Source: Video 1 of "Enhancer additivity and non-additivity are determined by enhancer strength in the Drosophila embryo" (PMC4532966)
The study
The authors put large transgenes (BACs) carrying the regulatory region of hunchback, knirps or snail into flies, with the gene replaced by a yellow reporter tagged with 24 MS2 stem loops. They film transcription in living embryos with both the primary and shadow enhancers present, or with one replaced by neutral sequence.

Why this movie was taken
It is the basic description of the hunchback BAC>MS2 reporter, apparently the intact version with both enhancers. Mothers supply Histone-RFP (red, nuclei) and MCP::GFP (green), which binds the MS2 loops in newly made RNA, so a bright green spot marks a site of active transcription. Single panel, maximum projection, one flattened embryo, anterior left, ventral view up. It runs from nuclear cycle 10 to gastrulation; the printed clock (time since imaging began) goes from 0 to 117 min over 226 frames, about 31 s apart. No scale bar is visible.

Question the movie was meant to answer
Where along the embryo, and when, is the hunchback reporter transcribed during early development?

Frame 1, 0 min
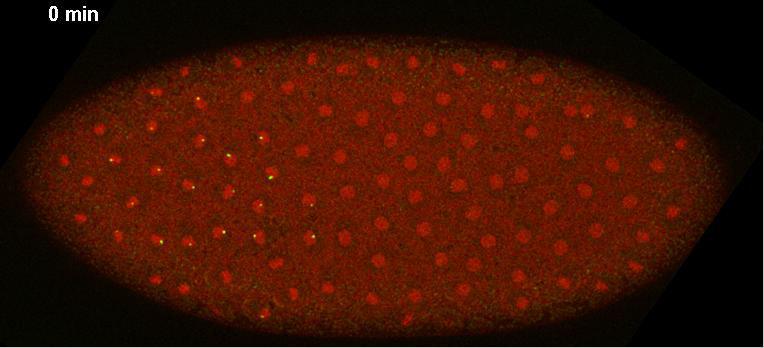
This embryo is a syncytium: its nuclei share one cytoplasm and divide rapidly and nearly in step, without membranes between them. Position is encoded by maternal gradients. In earlier work, Bicoid, concentrated at the anterior end, was shown to activate hunchback through a primary enhancer near the promoter and a more distant shadow enhancer. Hunchback protein then helps position the gap genes and the segments. Here the BAC carries that regulatory DNA but makes yellow RNA with MS2 loops, so an MCP::GFP spot reports polymerases currently working on the reporter, not Hunchback protein. The movie asks which nuclei transcribe it, and when, as mitoses repeatedly interrupt transcription.

The embryo is probably late in cycle 10: Histone-RFP nuclei are few, widely spaced and mostly rounded, as in interphase, amid a diffuse histone signal that is probably the maternal pool awaiting new chromatin. Nuclei toward the anterior tip are already about a tenth smaller than mid-embryo ones, so they may be starting to condense. The reporter is active in many anterior nuclei, back to roughly 40% of the visible embryo length, as expected of Bicoid-driven activation. Spots vary in brightness and some anterior nuclei lack one, so initiation is probably staggered or bursty. Active nuclei typically show one spot, consistent with a single reporter copy. One faint posterior spot may be sporadic transcription or background.

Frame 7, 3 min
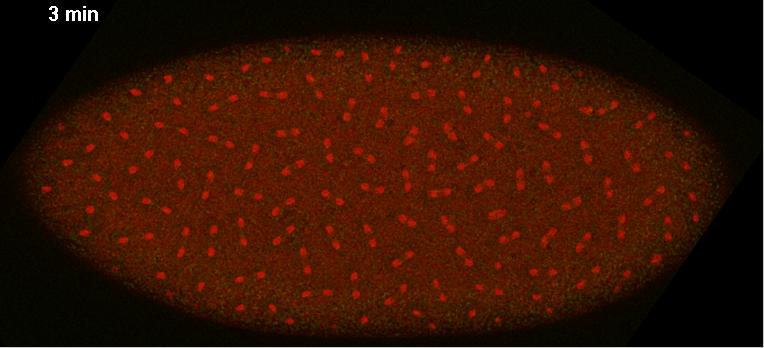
The embryo goes through a mitosis, probably ending cycle 10, and this shuts the reporter off. Within about a minute, the Histone-RFP nuclei shrink into compact, brighter bodies as chromosomes condense. Anterior MCP::GFP spots thin to a few, and essentially none remain by 2 min. Condensing chromatin probably blocks new initiation while polymerases already on the gene finish or are released, shedding their RNA. The loss is therefore a cell-cycle interruption, not evidence that Bicoid input has gone.

After roughly a minute of compact, metaphase-like chromatin, sister chromosomes separate rapidly, first near both ends and the margins, then in the middle. By 3 min the terminal daughters are well apart, while many central pairs are still close, some joined by thin chromatin strands. Such waves are known to reflect Cdk1 activity coordinated through the shared cytoplasm.

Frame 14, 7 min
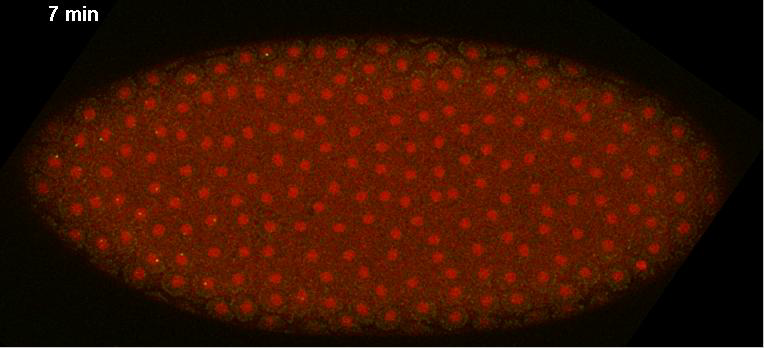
The embryo finishes this mitosis and enters the next interphase, probably cycle 11, and anterior nuclei switch the reporter back on. By 4 min sister chromosome sets are mostly well apart and evenly spaced, presumably pushed by spindle and astral microtubules. From 5 to 7 min Histone-RFP nuclei round up and enlarge as chromatin decondenses and nuclear import resumes.

A few faint MCP::GFP spots appear near 6 min. By 7 min a dozen or so are clear, nearly all in the anterior third, while equally decondensed central and posterior nuclei stay dark. Open chromatin alone is therefore not enough; the restriction fits renewed Bicoid activation. The delay of about 3 min after separation probably combines nuclear re-formation, Bicoid re-entry and the accumulation of enough looped RNA to detect. Many anterior nuclei remain silent, so restart is staggered.

Two unusually close nuclei on the posterior flank divide along the same line. One separates late and keeps a chromatin bridge between its daughters, and its inner daughter ends up against the inner daughter of the neighbour. Crowded spindles may have interfered; in other work, weakened membrane furrows between nuclei let spindles collide and nuclei fall inward (PMC10153138).

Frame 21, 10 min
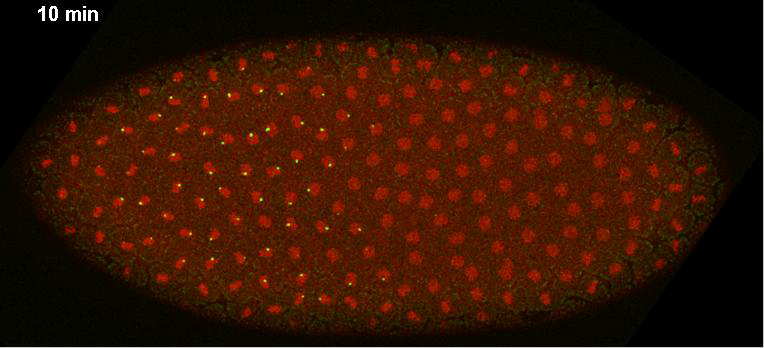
The embryo extends hunchback reporter activity backward through cycle 11, then starts shutting it off as the next mitosis arrives. Between 7 and 9 min, MCP::GFP spots brighten and appear in nearly all anterior nuclei, as polymerases load onto the gene. Activation spreads from the anterior third to roughly mid-embryo, while comparably decondensed posterior nuclei stay mostly dark. The later mid-embryo start fits lower Bicoid taking longer to trigger initiation, although these nuclei also left mitosis slightly later.

By 10 min chromatin has condensed into compact, often elongated, plate-like bodies at both ends, while central nuclei remain larger and rounder. Anterior-tip nuclei have lost their spots, and those just behind keep dimmer ones beside condensed chromatin, probably polymerases finishing after initiation stops. The temporary anterior gap therefore follows the mitotic wave and need not mean local repression. Reporter transcription gets only about four minutes this cycle.

On the posterior flank, the two inner daughters from the neighbouring divisions still touch, and the one that was bridged stays paler.

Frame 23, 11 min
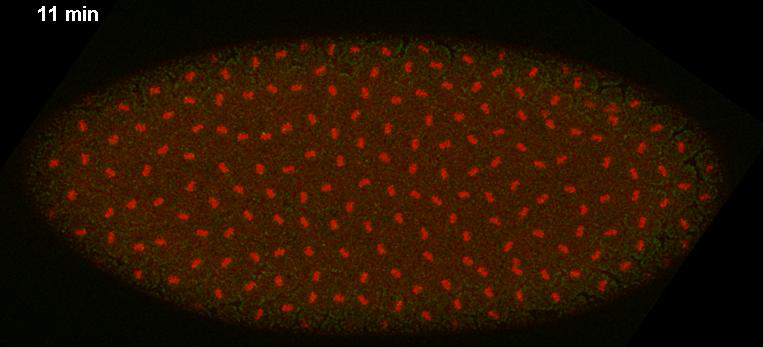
The embryo brings the whole nuclear layer into the mitosis ending probable cycle 11, and hunchback reporter transcription stops almost everywhere. The central nuclei, still large and round at 10 min, condense within about half a minute into compact, plate-like Histone-RFP bodies, catching up with the ends. No pair of sister sets has clearly pulled apart, so most nuclei are probably near metaphase.

MCP::GFP spots dim at the edge of the condensing chromatin, persist longest in the mid-anterior region where condensation came later, and are essentially gone by 11 min. This order ties the shutdown to the mitotic wave. Losing bright spots in about a minute suggests that some polymerases are released early rather than all finishing the gene; in earlier work on Ubx, mitosis aborted nascent transcripts. If initiation stopped before 10 min, though, normal completion could contribute more.

Both daughters of the bridged posterior nucleus, and to a lesser degree the neighbour's daughter touching one of them, are more diffuse than the plates around them. Damaged or unevenly shared chromatin may delay condensation, or these nuclei may be sinking from the surface.

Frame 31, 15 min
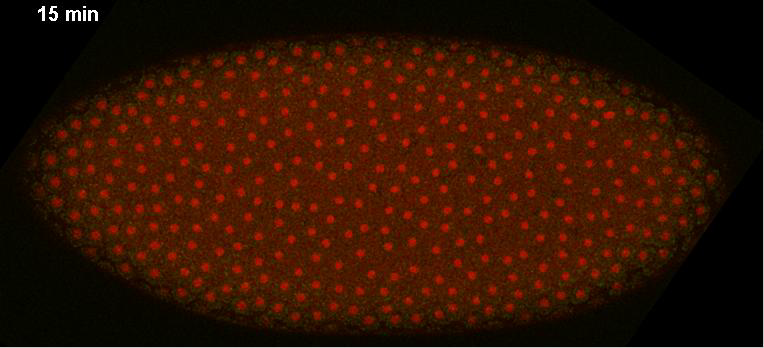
The embryo completes this mitosis and begins probable cycle 12, with the hunchback reporter still off everywhere. Chromosomes stay aligned for more than a minute, as expected while spindle attachments are completed. Sister sets then separate near the anterior end and along the margins, with posterior-tip pairs also early. About half a minute later anterior daughters are well apart, while many pairs just behind mid-embryo are still in early anaphase. By 14 min nearly all have split, roughly doubling the nuclei. The ends again lead, as they did in condensation, which fits a wave of Cdk1 inactivation and cyclin destruction.

By 15 min the daughters have become small, round, evenly spaced Histone-RFP nuclei, so chromatin is starting to decondense. No convincing MCP::GFP spots have returned, even anteriorly. Only about two minutes after separation, this silence fits the restart delay seen last cycle rather than lost Bicoid input.

On the posterior flank, the two touching nuclei stretch but do not clearly split, and each persists as one unusually bright, compact body among normal daughters. They have probably failed to segregate and now carry extra chromatin.

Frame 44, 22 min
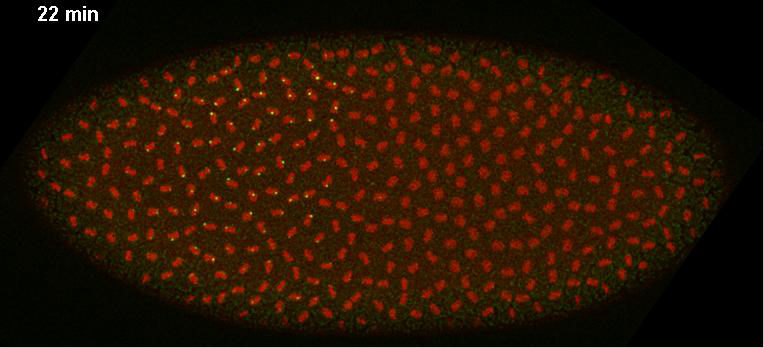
The embryo runs through most of probable cycle 12, switching the hunchback reporter on from the anterior end backward and then shutting it down for the next mitosis. As Histone-RFP nuclei enlarge, the first MCP::GFP spots appear near the anterior tip at 16 min, spread through the anterior third by 18 min and reach almost mid-embryo by 19–20 min. This order fits earlier firing where Bicoid is higher, though anterior nuclei also left mitosis first. Spots brighten until about 20–21 min, probably as polymerases accumulate along the gene, and nearly every anterior nucleus joins in, leaving a clear posterior border.

A few isolated posterior nuclei keep spots for about two minutes, which supports genuine sporadic transcription rather than background.

By 21 min chromatin condenses at the tips; by 22 min anterior nuclei are plate-like, tip spots are gone, and dim ones persist farther back. Central-posterior nuclei condense last.

Of the two abnormal posterior nuclei, one closes up against a neighbour and disappears by about 18–19 min, leaving a gap, probably because it sank inward (nuclear fallout). The other stays at the surface, compact and over-bright, while normal nuclei around it decondense.

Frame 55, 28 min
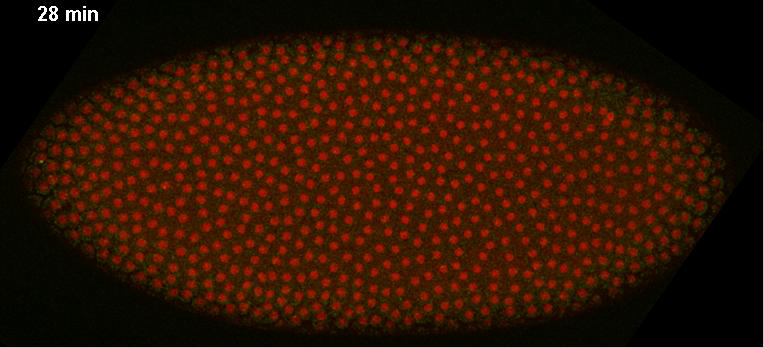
The embryo completes the mitosis ending probable cycle 12 and enters probable cycle 13, with the hunchback reporter only beginning to restart near the anterior tip. The dim MCP::GFP spots beside condensed chromosomes vanish by 23 min, as the whole nuclear layer reaches metaphase-like plates, so nascent RNA is again cleared within about a minute.

Plates then hold, probably while spindle attachments are completed. Sister sets start separating near the anterior tip at about 24 min; by 25 min tip daughters are apart, those behind are stretched in anaphase, and most central nuclei have not split. Nearly all have by 26 min. This steep wave again fits Cdk1 inactivation spreading through shared cytoplasm.

By 28 min Histone-RFP nuclei are rounder, larger and densely packed as chromatin decondenses. One clear spot marks the anterior tip, with perhaps a few faint ones behind. Tip nuclei have both high Bicoid and a head start out of mitosis, so either could explain their lead.

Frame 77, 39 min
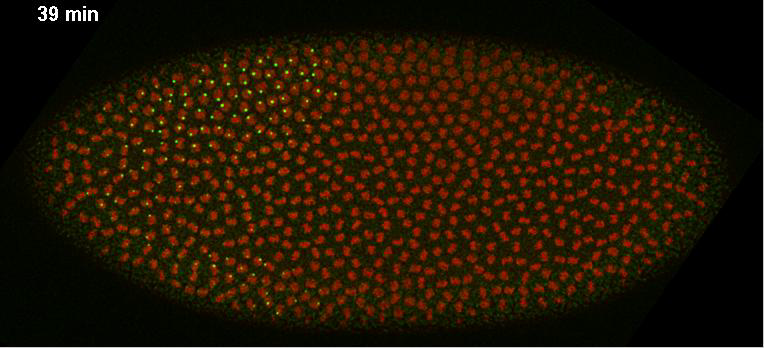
The embryo passes through probable cycle 13, transcribing the hunchback reporter for about ten minutes, more than twice as long as in cycle 11. By 30 min MCP::GFP spots fill the anterior 40%, and a thinner fringe reaches almost mid-embryo by 34 min. Spots brighten until about 36 min, then look nearly steady, probably as polymerase loading balances RNA release. The longer window should yield more RNA; in earlier work, slower DNA replication and Chk1 activity lengthened these cycles. Scattered posterior spots mostly fade by 36–37 min, so activity there again looks sporadic.

By 39 min Histone-RFP chromatin is compact and elongated across the ventral surface, tips and posterior, as mitosis begins. One lateral flank lags: its nuclei stay rounder, and its anterior ones keep bright spots, while ventral nuclei at the same anterior–posterior level have largely lost theirs. Since Bicoid should be similar there, this strengthens the case that mitotic timing, not lost activator, stops transcription. This wave is lopsided rather than purely tip-led.

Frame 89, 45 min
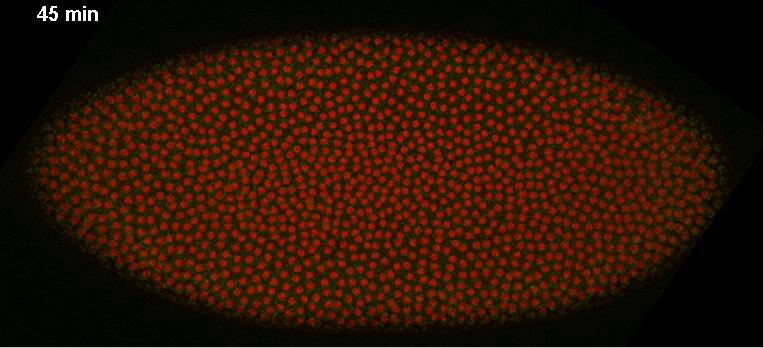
The embryo completes the mitosis ending probable cycle 13 and enters probable cycle 14, with hunchback reporter transcription shut off everywhere. The lagging anterior flank condenses last, and its many bright MCP::GFP spots are almost all gone within about a minute, by 40 min, again tying shutdown to local mitotic timing.

Chromosomes hold as plates through 41 min, then sister sets separate rapidly. By 42 min most ventral and posterior daughters are apart, while much of the late flank is still in metaphase or early anaphase; it finishes about a minute later. The anaphase wave thus keeps the lopsided order of condensation.

An MCP::GFP haze clings to the anterior plates, and in anaphase it is drawn into streaks between separating sister sets, persisting longest on the late flank and fading by about 44 min. It ends at the same border as the earlier spots, and posterior spindles lack it, so it is not simply free MCP::GFP entering every spindle. Probably it marks reporter RNA released at mitosis but held near the chromosomes, not renewed transcription.

By 44–45 min, roughly twice as many Histone-RFP nuclei are round, enlarging and evenly packed. No convincing spots have returned, which fits the usual restart delay. In normal embryos, cycle 14 is the long interphase when cellularization occurs.

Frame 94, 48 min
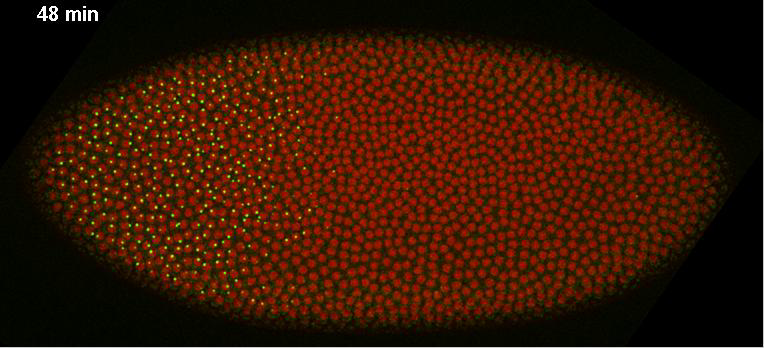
The embryo restarts the hunchback reporter in early cycle 14, and activation sweeps from the anterior tip to about 40% of embryo length in roughly two minutes. A few faint MCP::GFP spots appear near the tip at 46 min, three to four minutes after sister separation. They fill much of the anterior third by 47 min, and by 48 min most nuclei there carry one bright spot. The rapid brightening means polymerases are loading faster than finished RNAs leave.

Histone-RFP nuclei enlarge everywhere, yet the posterior stays dark apart from an isolated spot. Posterior nuclei left the last mitosis early, so a head start alone cannot explain the anterior lead; this strengthens the case for Bicoid input.

Beyond the dense border, scattered single nuclei fire to about 43%. There Bicoid is probably near the limiting level, so some nuclei start later or by chance. The boundary may still be moving.

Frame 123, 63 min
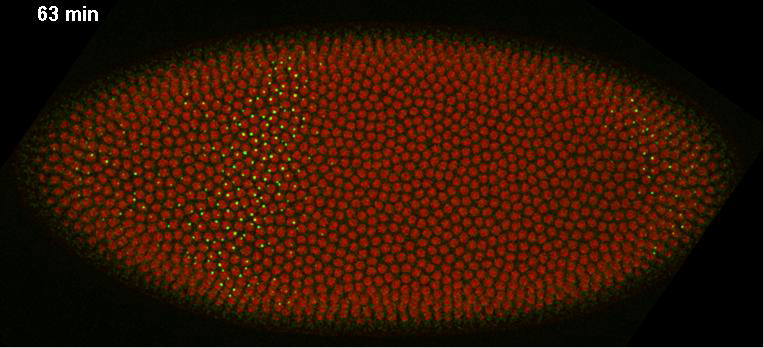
The embryo switches from a broad anterior hunchback domain to two separate bands, without a mitosis. MCP::GFP spots fill the anterior 40% by about 50 min, and the border then sharpens, with only scattered flickers beyond it. Spots in front of this border dim from about 56 min, and from about 60 min nuclei there lose them, leaving by 63 min a band just ahead of the border and sparser spots toward the anterior tip.

Histone-RFP nuclei stay round and uncondensed, and the loss takes minutes, so this is regulated shutdown. It starts where Bicoid should be plentiful, so activator level alone cannot explain it; repression or reduced Bicoid activity is likely. The surviving band probably reflects a handover: in other work a third, gap-gene-regulated stripe enhancer drives a stripe here and the posterior domain, while the two early enhancers drive the broad anterior domain (PMC4368514).

A new domain starts near the posterior tip at 51 min and extends forward into an arc by 56–58 min. Bicoid is scarce there; in earlier work, terminal signalling through Tailless drove this domain. The isolated posterior spot at 48 min may have been its first sign.

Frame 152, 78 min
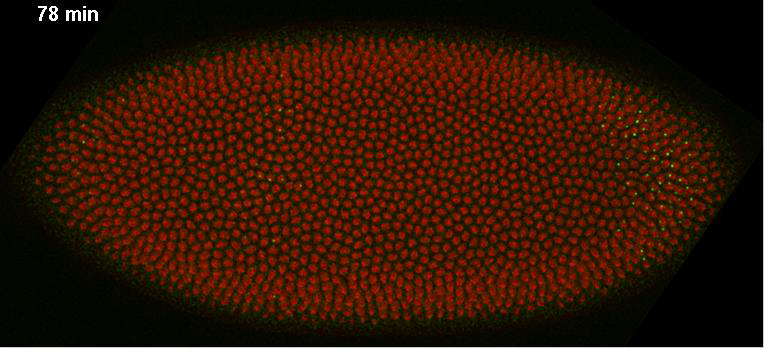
The embryo now turns down the anterior hunchback band while the posterior domain gains active nuclei, so the two bands respond to different local inputs. The anterior band narrows from its front by 66 min, while its rear border stays near 40% of the visible length. Its MCP::GFP spots then dim and thin out, falling to about a quarter of their 63 min number by 71 min; a sparse row of 15–30 firing nuclei remains through 78 min. Sparse spots near the anterior tip also fade.

Posterior nuclei keep firing, rising from about 40 to over 60 imaged active nuclei by 77–78 min, which argues against bleaching, lost MCP::GFP or a general transcription stop. Since one stripe enhancer is reported to drive both bands (PMC4368514), declining activator input or gap-gene repression specific to the anterior is more likely than loss of the enhancer itself. The posterior domain also lies slightly farther forward than at its start, as known for this domain, whose rear border shifts forward under Huckebein control (PMC2760955).

Histone-RFP nuclei remain undivided but look smaller in face view, with wider gaps between them. They are probably lengthening inward, as is known during cellularization, though the new membranes are not labelled.

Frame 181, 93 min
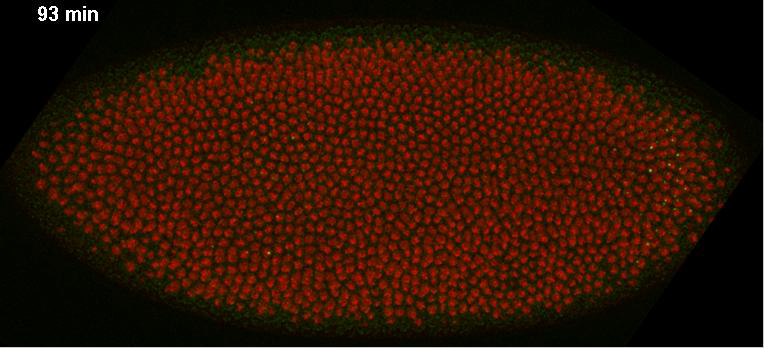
The embryo now narrows and thins the posterior hunchback domain too, as its cell layer deepens. About 50 posterior nuclei still fire at 85–86 min; then MCP::GFP spots thin, halving to a small group just in front of the posterior tip by 93 min. Activity is lost both ahead of and behind this group. Waning terminal activation or gap-gene repression could explain this, though nuclei sinking out of focus may dim some spots.

Roughly 15–20 nuclei of the old anterior band keep firing weakly until about 91 min, and about ten remain at 93 min. This long, sparse tail suggests that the enhancer input fades to a low firing probability rather than closing all at once.

From about 84 min a nucleus-free rim of diffuse MCP::GFP widens along the flanks, probably apical cytoplasm above nuclei that now sit deeper as cellularization advances. By 93 min the Histone-RFP nuclei pack less evenly, perhaps because they are shifting to different depths before gastrulation, but no ventral furrow is visible.

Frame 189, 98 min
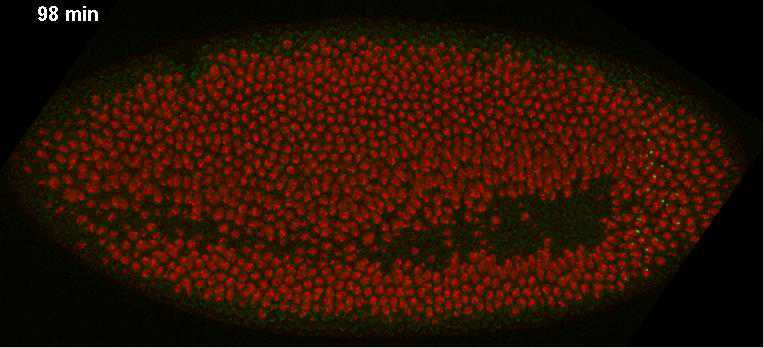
The embryo begins gastrulation, probably by folding its mesoderm inward. A strip of ventral nuclei thins at about 94 min and opens into gaps by 95 min, widest toward the posterior; a smaller, separate gap opens near the anterior end at 95–96 min while nuclei between the two still fill the view. The cells are probably not lost. In earlier work, Twist and Snail drive myosin-based apical constriction, which pushes nuclei basally, here presumably below the imaged depth. Stragglers within the strip suggest that neighbouring cells act out of step, while bordering nuclei elongate toward it, as if their cells are being pulled. The strip lies off-centre, so this view is somewhat ventrolateral. A deepening notch on the anterior flank is probably the cephalic furrow.

The anterior hunchback band is nearly off, with a few weak spots, but posterior MCP::GFP spots persist at a steady number in a narrow transverse stripe just ahead of the tip, with nuclei at the tip remaining silent. The posterior program has thus narrowed rather than ended.

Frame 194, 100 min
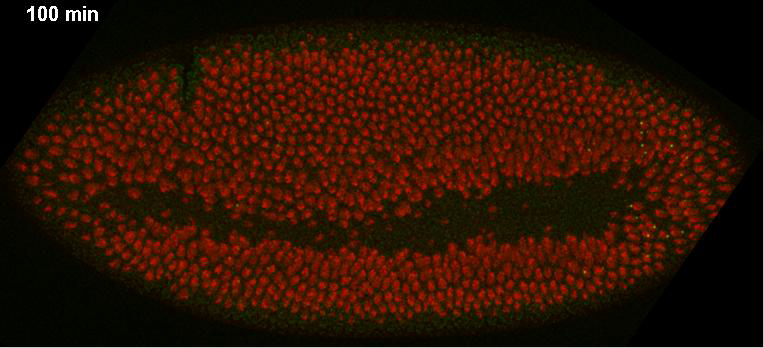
The embryo extends mesoderm folding along nearly the whole ventral side: the separate gaps join into one continuous strip free of imaged nuclei, as the middle and anterior catch up with the posterior. Stragglers within the strip mostly fade where they sit over one to two minutes instead of sliding to its edges. This supports nuclei sinking basally out of the imaged depth as their cells constrict apically. Bordering nuclei stay elongated toward the strip, consistent with tension from the constricting cells, though no membrane marker shows the furrow itself.

The flank notch deepens within about two minutes into a narrow slit running across the body axis, strengthening its identification as the cephalic furrow. In earlier work, Even-skipped and Buttonhead positioned this fold.

The posterior hunchback stripe still fires, but its MCP::GFP spots are fewer and lie mainly on either side of the ventral strip, whose end now reaches toward it. Some ventral spots may simply have been carried out of view, so thinning need not mean repression.

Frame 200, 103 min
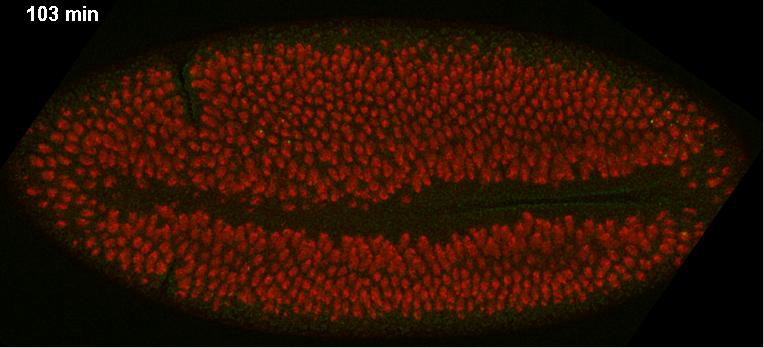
The embryo now visibly folds its ventral mesoderm inward. By 102 min a dark crease opens along the posterior half of the nucleus-free strip, edged by diffuse MCP::GFP cytoplasm, and it lengthens over the next minute. This strengthens the furrow interpretation: constriction has probably given way to invagination. Bordering nuclei close in, narrowing the posterior strip by roughly a third, and stay elongated toward the crease, as expected if lateral cells are drawn in behind the mesoderm. The posterior again leads, and the last stragglers disappear.

The cephalic furrow deepens, and a matching notch on the opposite flank appears at about the same anterior–posterior level, as expected for a fold specified around the embryo.

The posterior hunchback stripe still fires on one flank but is nearly lost on the other. Its nuclei shift toward the tip as the strip opens between the two sides, so movement out of view could explain part of the loss. About three neighbouring nuclei behind the cephalic furrow fire, one of them in every frame since about 101 min, so the old anterior domain keeps scattered activity.

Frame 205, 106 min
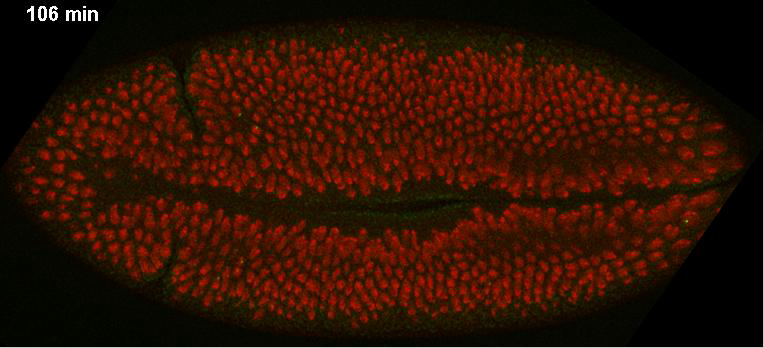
The embryo closes its ventral furrow over the posterior mesoderm while the posterior tissue starts moving around the tip. By 104 min the furrow reaches the posterior end, and within about a minute its lips meet there in a thin seam. The open pit now lies at mid-embryo, while the anterior strip stays shallow and wider, so internalization still leads from the posterior. Elongated lateral nuclei crowd to the seam, as expected if ectoderm is replacing the invaginated mesoderm.

Posterior nuclei on both flanks slide tipward, becoming stretched and more widely spaced. This is probably early germband extension, helped by the posterior midgut invaginating out of view. One bright MCP::GFP spot rides this movement, slowly then faster, and disappears by 106 min; another on the opposite flank brightens and travels the same way. The nearly lost flank therefore still transcribes, and displacement explains much of the apparent fading of the hunchback stripe.

Both arms of the cephalic furrow deepen. Behind it, one nucleus has now fired for about five minutes, and another starts on the opposite flank near 105 min.

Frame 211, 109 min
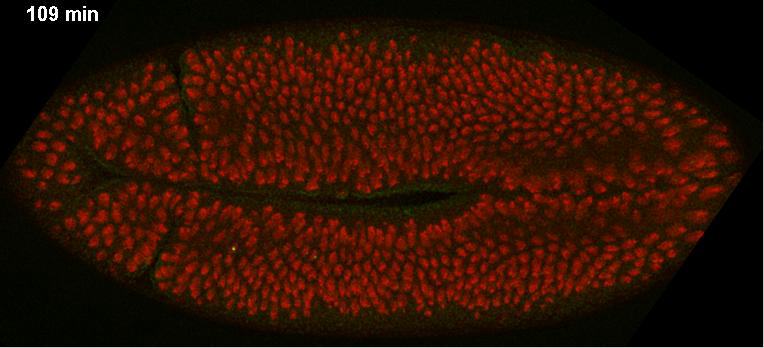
The embryo seals its ventral furrow from the posterior forward as germband extension carries the posterior hunchback stripe out of view. Nuclei of the two flanks now meet, almost interlocking, along the posterior seam, probably bringing the ectoderm of the two sides together over the internalized mesoderm. Farther forward the broad nucleus-free strip narrows to a groove that forks near the head, so anterior tissue is catching up, while mid-embryo keeps an open pit. Dimmer patches widen beside the posterior seam, where nuclei have probably dipped below the imaged depth.

Posterior nuclei stretch along the body axis as they slide tipward. A bright MCP::GFP spot on one flank reaches the edge of view within half a minute; one near the seam on the other moves the same way and fades by about 108 min. None is clear by 109 min, so the reporter's final shutdown there cannot be timed.

Behind the cephalic furrow, whose arms now extend toward the ventral groove, one nucleus that had fired since about 101 min goes dark by 109 min. On the opposite flank the nucleus that started near 105 min brightens throughout, and a second fires near it from about 106 min. Late anterior activity is thus rare but can last many minutes.

